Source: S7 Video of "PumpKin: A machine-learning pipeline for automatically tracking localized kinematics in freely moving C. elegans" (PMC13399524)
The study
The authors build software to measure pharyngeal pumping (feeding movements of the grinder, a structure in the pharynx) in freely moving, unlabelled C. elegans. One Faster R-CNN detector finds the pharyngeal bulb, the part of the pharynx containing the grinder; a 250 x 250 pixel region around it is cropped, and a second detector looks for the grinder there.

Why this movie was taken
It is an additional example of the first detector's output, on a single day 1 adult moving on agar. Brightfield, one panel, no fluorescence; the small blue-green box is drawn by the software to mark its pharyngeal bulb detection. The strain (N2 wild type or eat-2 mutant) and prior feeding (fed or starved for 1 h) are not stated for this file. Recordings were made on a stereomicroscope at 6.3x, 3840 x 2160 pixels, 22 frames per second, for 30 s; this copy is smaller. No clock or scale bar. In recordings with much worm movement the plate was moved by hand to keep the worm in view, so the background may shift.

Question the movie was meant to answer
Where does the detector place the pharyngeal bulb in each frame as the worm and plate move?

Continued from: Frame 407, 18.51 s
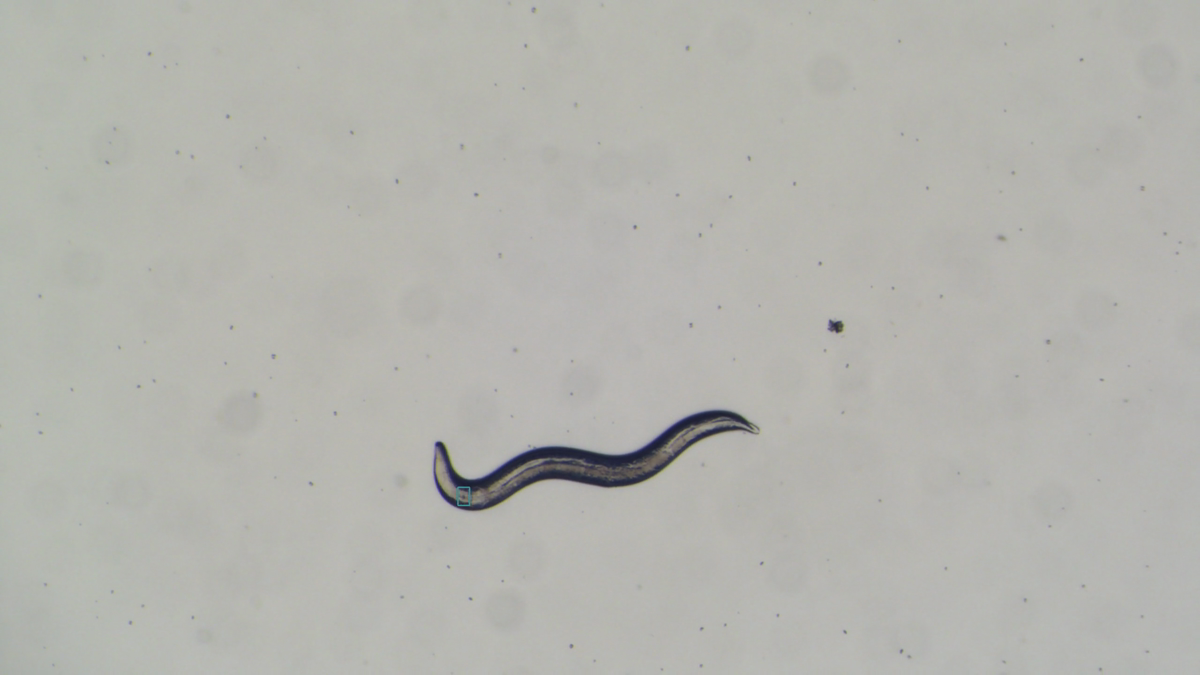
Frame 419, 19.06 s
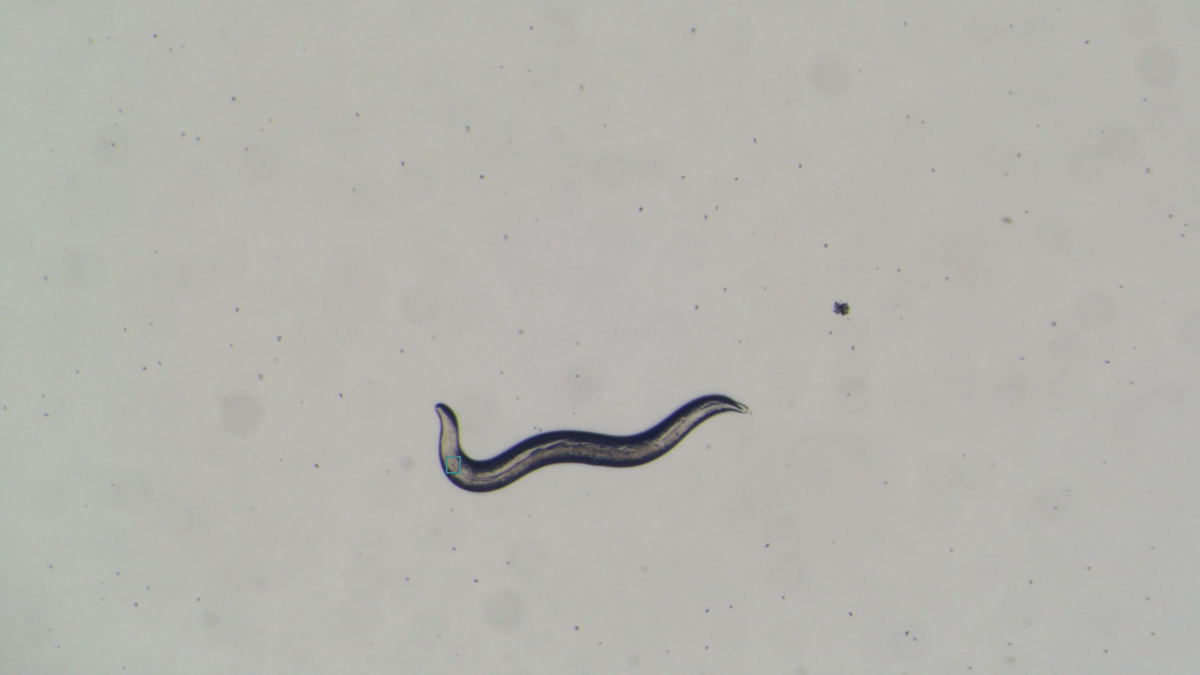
The worm keeps crawling forward at a steady pace while the front of its head goes through one fast swing of its own. Against the agar particles, bulb and tail each gain about a twentieth of a body length, so the trunk moves as a unit. The bend at the neck stays nearly fixed on the agar, and the bulb passes from near its peak into the limb ahead of it.

The nose opens slightly by 18.60 s and hooks inward until about 18.88 s. By 19.06 s it has flipped to the opposite side, while the neck bend behind it persists, leaving the head in a shallow S. Muscle near the nose has probably switched sides while neck muscle held its contraction, consistent with the RMD-like fast drive suggested earlier. The flip may start the next body bend or be only another flick.

The detector follows the bulb through the swing. The dark spot inside is probably the grinder, but its movement is too small to resolve here.

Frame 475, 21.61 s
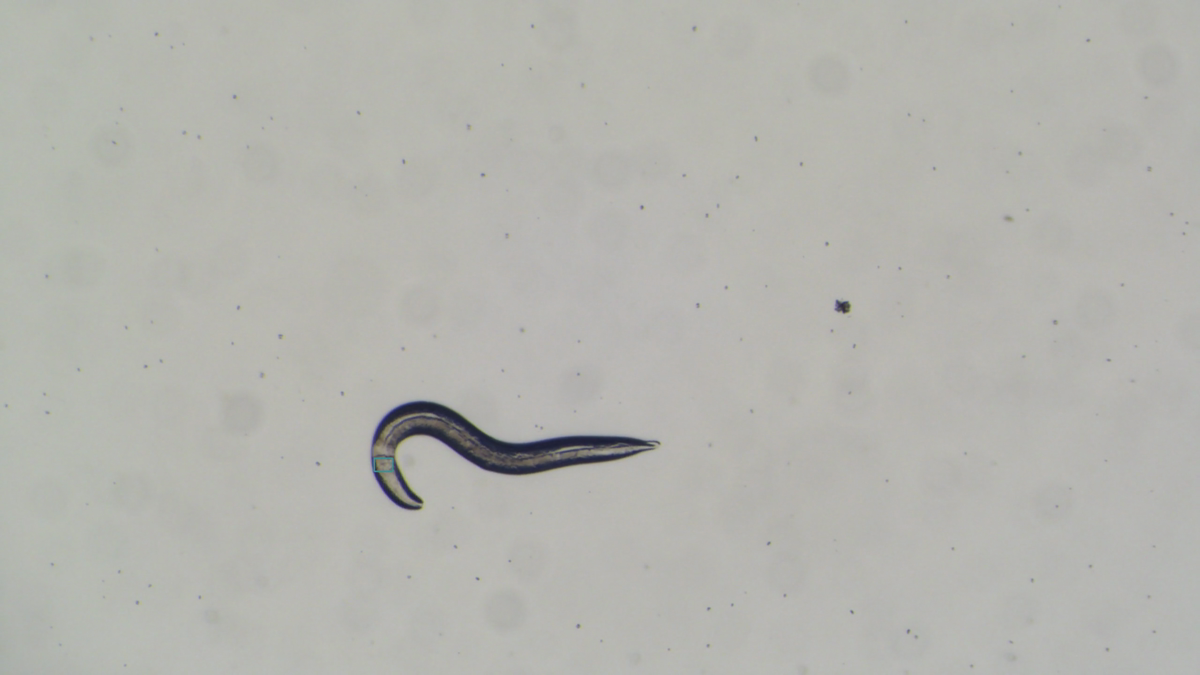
The worm pauses, lets the nose flip at 19.06 s relax, then throws a full body bend to that same side and crawls on. From 19.1 to about 19.5 s bulb and tail almost stop, and the head straightens until by 19.33 s the nose leans slightly back toward its old side. That flip was therefore probably another flick, although it anticipated the side of the next bend. The nose crosses over again by 19.60 s, the head is clearly bent the opposite way by 19.92 s, and by 20.33 s the bend includes the bulb. The arch's peak then stays almost fixed on the agar while the bulb passes through it, so contraction is probably spreading from head to neck muscle as the body advances.

The plate is nearly still. The bulb travels about a third of a body length along its curved path and the tail about a quarter, both fastest between 19.47 and 20.74 s. The older neck bend slips tailward by about a tenth of a body length, and the rear bends flatten until the posterior is nearly straight. The nose opens slightly by 21.20 s and hooks inward again, but never meets the trunk, so no omega turn is established.

The detector stays on the bulb throughout; pumping remains unresolved.

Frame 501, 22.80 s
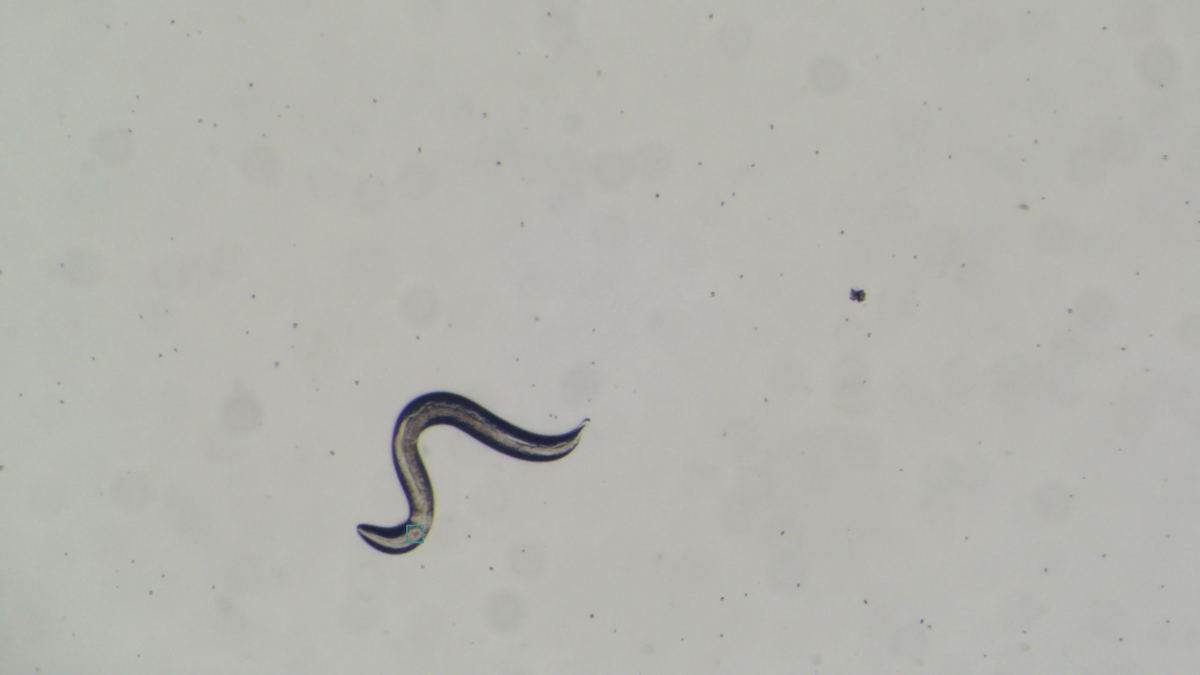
The worm is driving a clean forward wave, throwing its next head bend while head and tail advance together. Against the agar particles, bulb and tail each gain about a fifth of a body length; the bulb is fastest at 21.79–22.02 s and slows briefly near 22.6 s, whereas the tail moves more evenly. Both the arch and the bend behind it stay almost fixed, so the whole trunk now slides through them with little slip. The straight posterior is curving again as the tail enters the rear bend, so posterior muscle has probably joined the wave.

The nose opens outward by 21.79 s, flips to the opposite side by 22.02 s and hooks deeply by 22.20 s. The bend takes in the bulb by 22.61–22.80 s. Opposing head muscle has probably taken over and neck muscle followed, as in the previous half-cycle.

The detector keeps the bulb through this rapid reversal. The probable grinder is visible from 22.02 s, but its changing darkness cannot be separated from viewing angle, so pumping remains unresolved.

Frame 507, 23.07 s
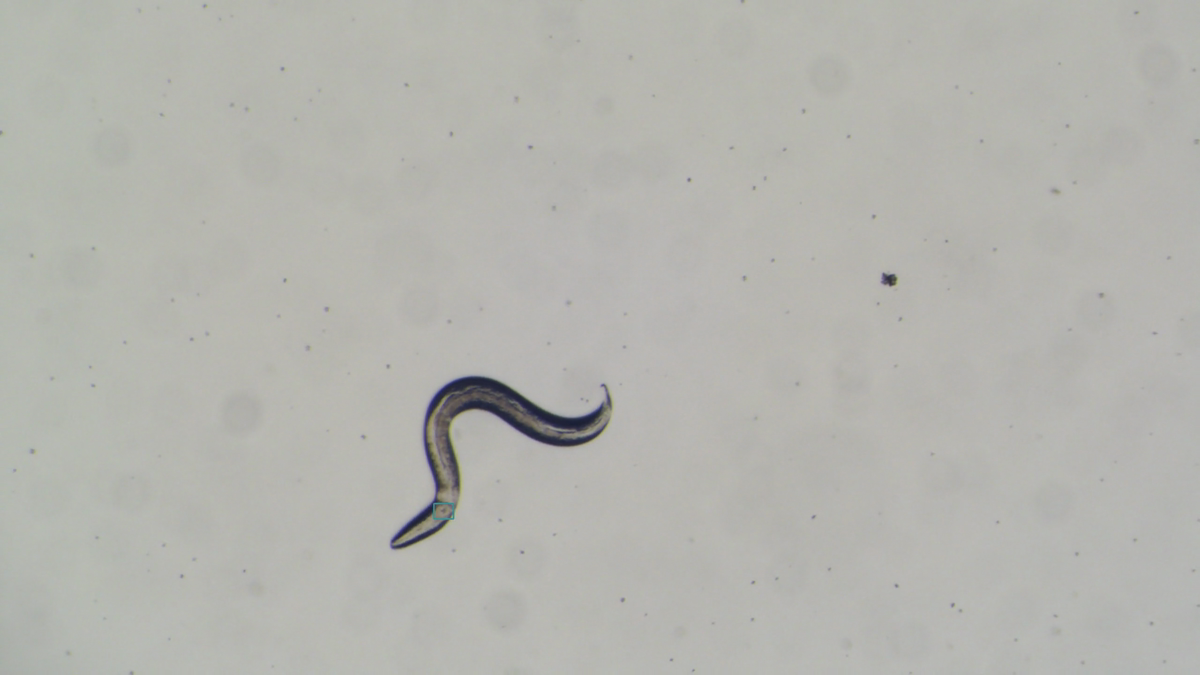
The worm has stopped advancing and is probably slipping into another reversal, just as its head unbends from the last swing. Against the agar particles, the bulb creeps forward until 22.89 s, then draws back toward the trunk by about 2% of body length by 23.07 s. The mid-body arch stays almost fixed while the tail tip curls progressively into a tighter hook, as if the posterior were bending and feeding backward. Drive may be passing toward AVA and A-type motor neurons, but this shift is too small to tell a reversal from a brief slip; tail bending alone could move the tip.

The head acts faster. The nose starts to turn outward at 22.89 s, flips to the opposite side by 22.93 s, and the head is nearly straight by 23.07 s, with the bend remaining at the bulb. Inner-side head muscle has probably relaxed, its opponent contracting briefly near the nose, while neck contraction persists.

The detector keeps the bulb, with the probable grinder visible inside, through this flip; pumping remains unresolved.

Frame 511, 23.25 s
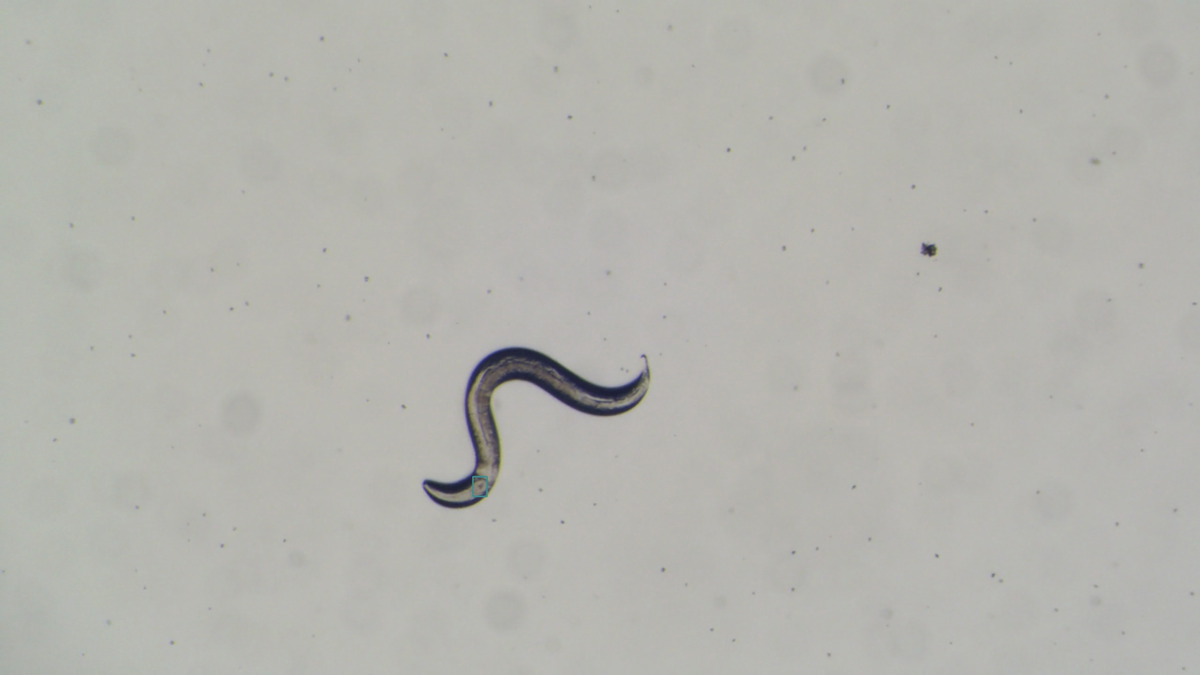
The worm pauses with its trunk still while its head muscles bend the nose back to the side it left at 23.07 s. Relative to the agar particles, the tail tip and mid-body arch stay in place and the tail hook stops tightening. The bulb moves headward by only 1–2% of body length, about the scatter of its position. The reversal suspected at 23.07 s is therefore not supported so far; a brief slip and pause fit better.

The nose turns inward fastest within the first 0.05 s, then more gradually, until the head forms a smooth hook continuous with the bend at the bulb. The outward flip was thus a flick, not the next body bend. Inner-side muscle near the nose has probably contracted again while neck muscle kept its tone, consistent with fast RMD-like drive superimposed on slower SMD drive.

The detector follows the bulb. The probable grinder looks sharper at 23.25 s, but the changed head posture could explain this, so no pump is established.

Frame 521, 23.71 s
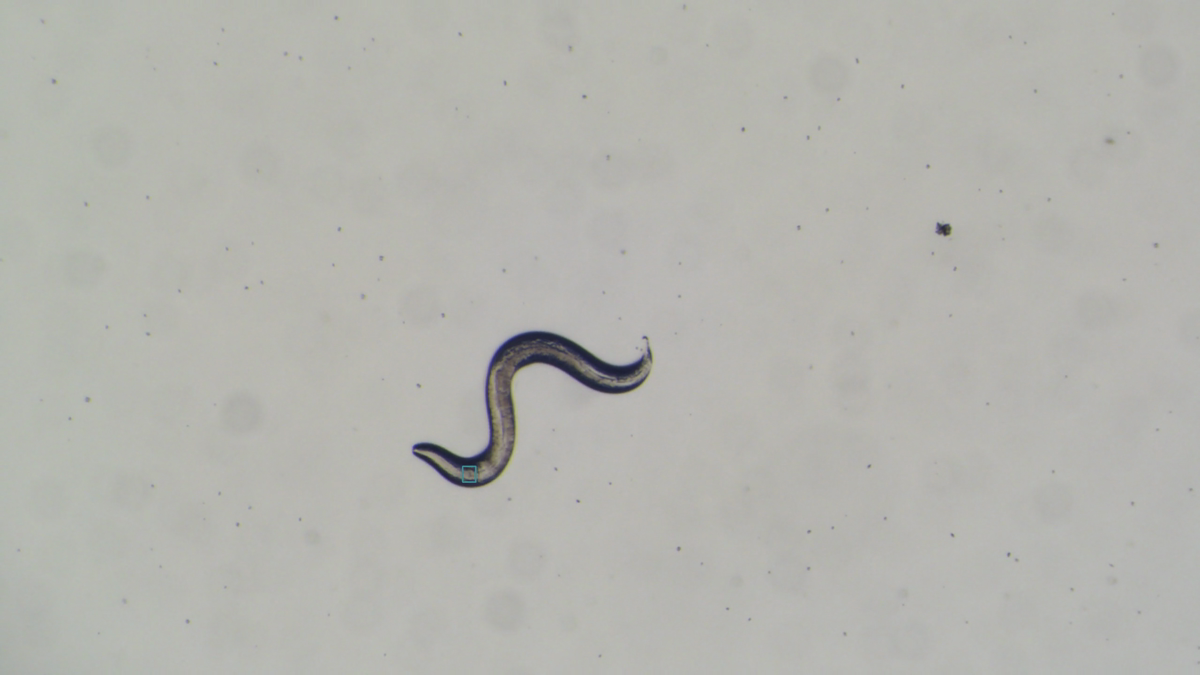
The worm has resumed forward crawling, so the halt at 23.07–23.25 s was a pause or brief slip and not the start of a sustained reversal. Relative to the agar particles, the bulb advances steadily by 6–7% of body length, and the tail follows by about half that, with clear movement only after 23.34 s. The neck, mid-body and rear bends stay almost fixed while the trunk slides through them. The body wall muscles have therefore regained thrust with good grip, probably under continued AVB and B-type drive.

The bulb passes from the rear limb of the neck bend to its peak. Ahead of it, the head curls further inward until 23.48 s and holds that bend until about 23.62 s. By 23.71 s the nose tip has turned outward, leaving a shallow S. Muscle near the nose is probably switching sides while neck muscle stays contracted; this could seed the next body bend or be another flick.

The detector follows the bulb throughout; pumping remains unresolved.

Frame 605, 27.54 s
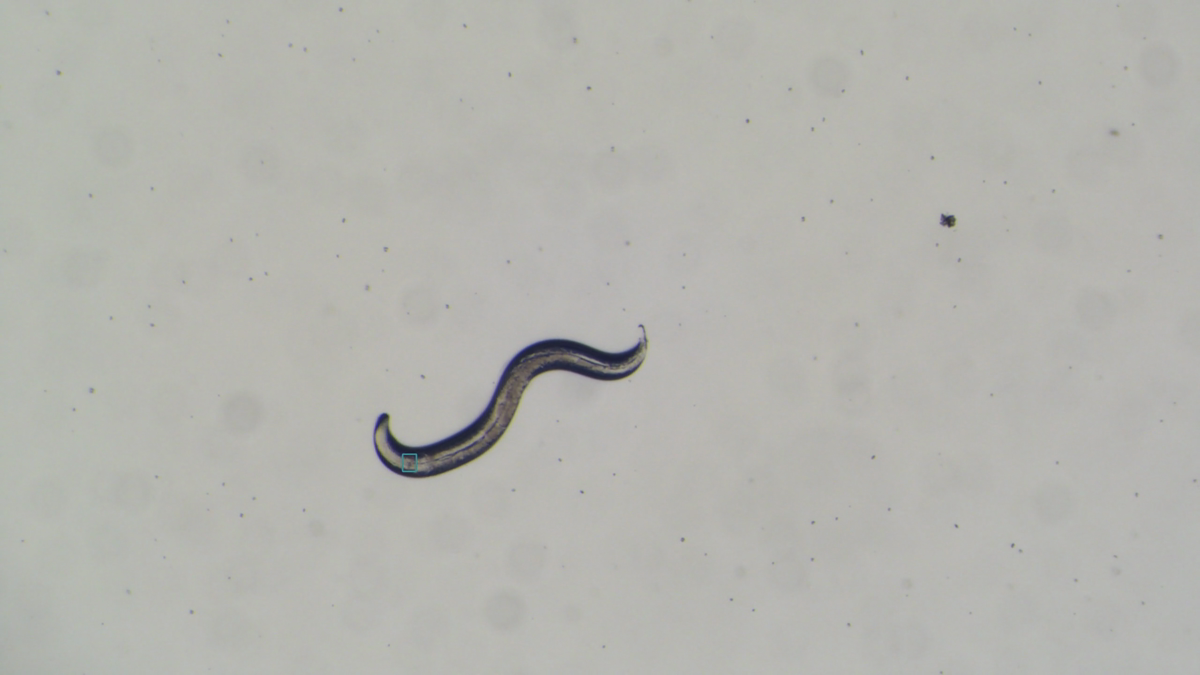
The worm has stopped crawling but keeps swinging its head, so head and trunk muscle have come apart again. Against the agar particles, the bulb gains about a sixth of a body length, nearly all by 25.62 s. The tail advances a few percent of body length by 24.35 s, then stalls. Most of the bulb's gain therefore comes from the anterior body opening out, as the neck bend flattens and the mid-body arch slips slightly tailward.

The nose opening at 23.71 s became a full head bend, not a flick: the nose crosses to the other side at about 24.16 s, and the bend deepens through 24.98 s and takes in the bulb by 25.62 s. That bend then unwinds instead of passing into the trunk. The nose flips back across by 26.44 s, just as the trunk slips backward by 2–3% of body length, and the head is bent to the other side by 26.90 s and hooks deeply by 27.54 s, merging with the remaining neck curve. Head motor neurons probably still alternate while B-type drive to the trunk is weak; sustained reversal is not seen.

The detector follows the bulb for most of this time, but its box shifts ahead of the grinder at 24.71 s and is missing at 24.89 s, although the bulb stays visible in the nearly straight head, so sharp bending cannot explain this lapse. Pumping remains unresolved.

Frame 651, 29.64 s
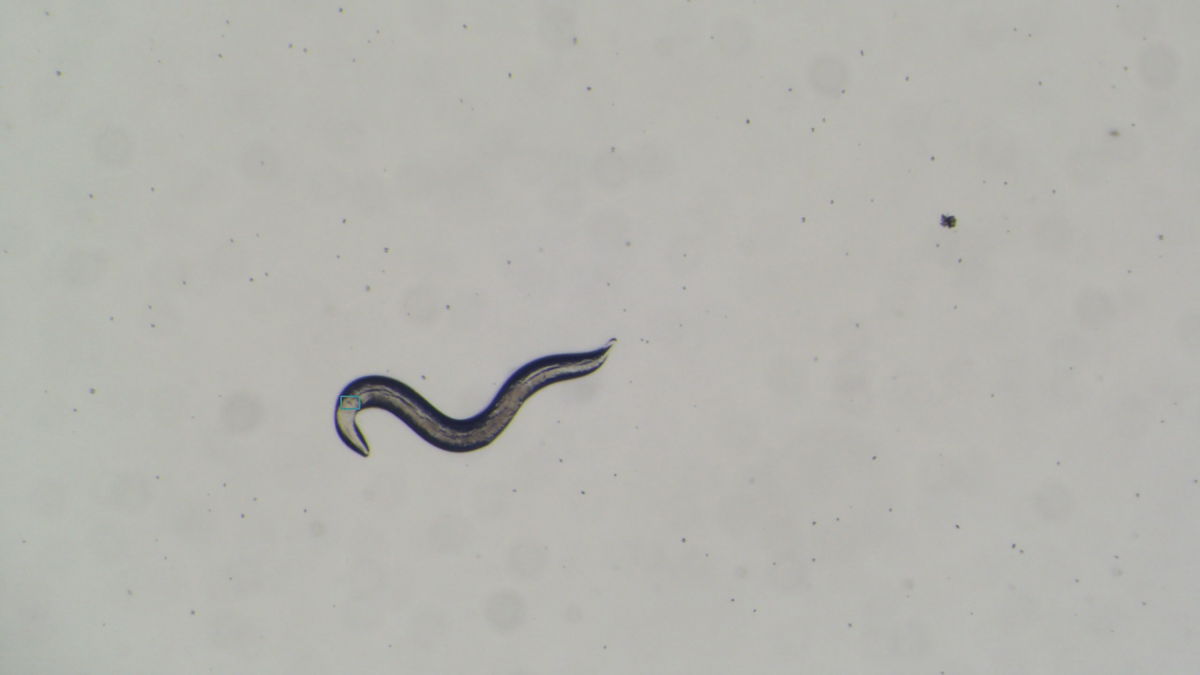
The worm has resumed forward crawling, and the head bend at 27.54 s passes into the trunk, so the halt was a pause and any weakness in B-type drive was brief. On the still plate, the bulb ends just over a fifth of a body length away, slowing at 28.6–29.3 s before picking up again. The tail gains less than a tenth. The bend behind the bulb deepens and shifts tailward until 28.22 s, then stays nearly fixed along the direction of travel, as if early slip gave way to better grip. The rear bends flatten.

The head opens at 27.90 s, and the nose has flipped to the opposite side by 28.22 s. A new arch forms by 28.59 s and stays almost fixed while the bulb moves through it, so neck muscle has probably followed head muscle. The nose then hooks tailward without touching the trunk, so no omega turn is established.

The detector holds the bulb throughout, with the probable grinder visible inside, but pumping remains unresolved.

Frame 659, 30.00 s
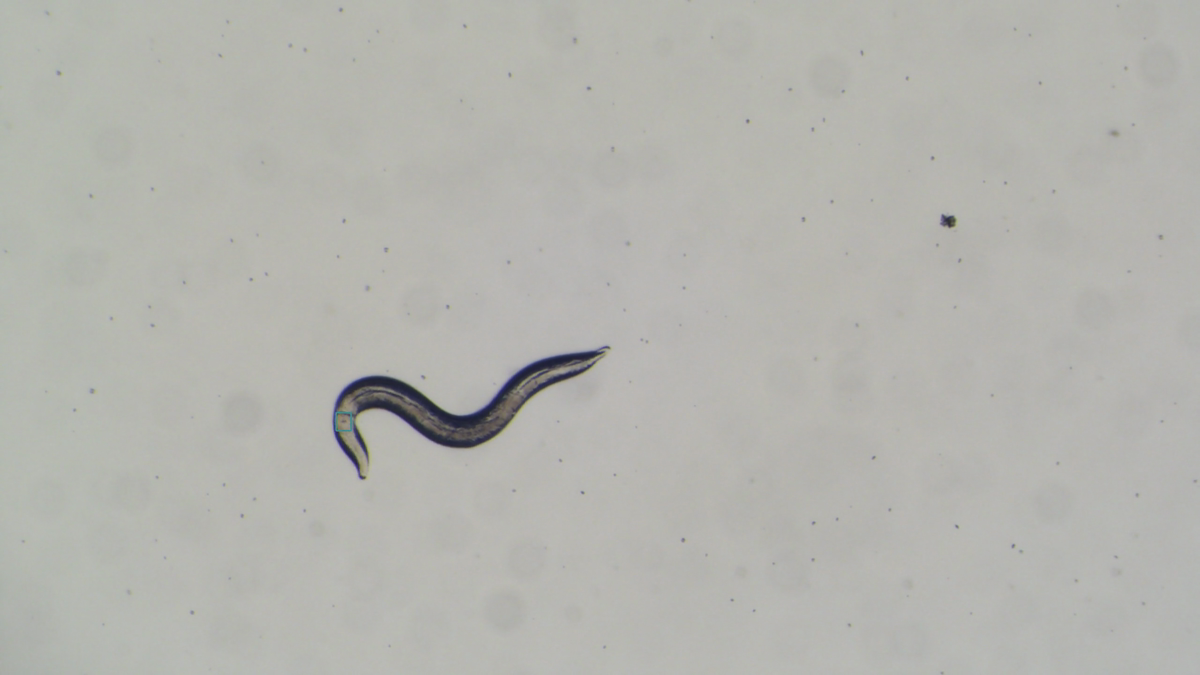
The worm ends the recording still crawling forward, with muscle near the nose starting to release the hook formed by 29.64 s. On the still plate, the bulb advances steadily by about 5% of a body length and the tail by roughly half that as its tip unbends. The arch stays almost fixed while the bulb passes from its peak into the limb ahead, so neck contraction persists; the mid-body bend flattens slightly, adding to the bulb's gain.

The nose moves along with the head until 29.82 s, turns outward abruptly by 29.86 s, and by 30.00 s curves slightly away from the arch. Inner-side muscle there has probably relaxed as its opponent contracted, perhaps through RMD. The recording stops before this can prove a flick or the next body bend, but the opening further weakens the case for an omega turn.

The detector follows the bulb, with the probable grinder visible inside. It lost or misplaced the bulb only briefly over the whole recording, near 4, 8.6–8.8 and 24.8 s, so locomotion rarely hid the bulb, although pumping was never resolved.

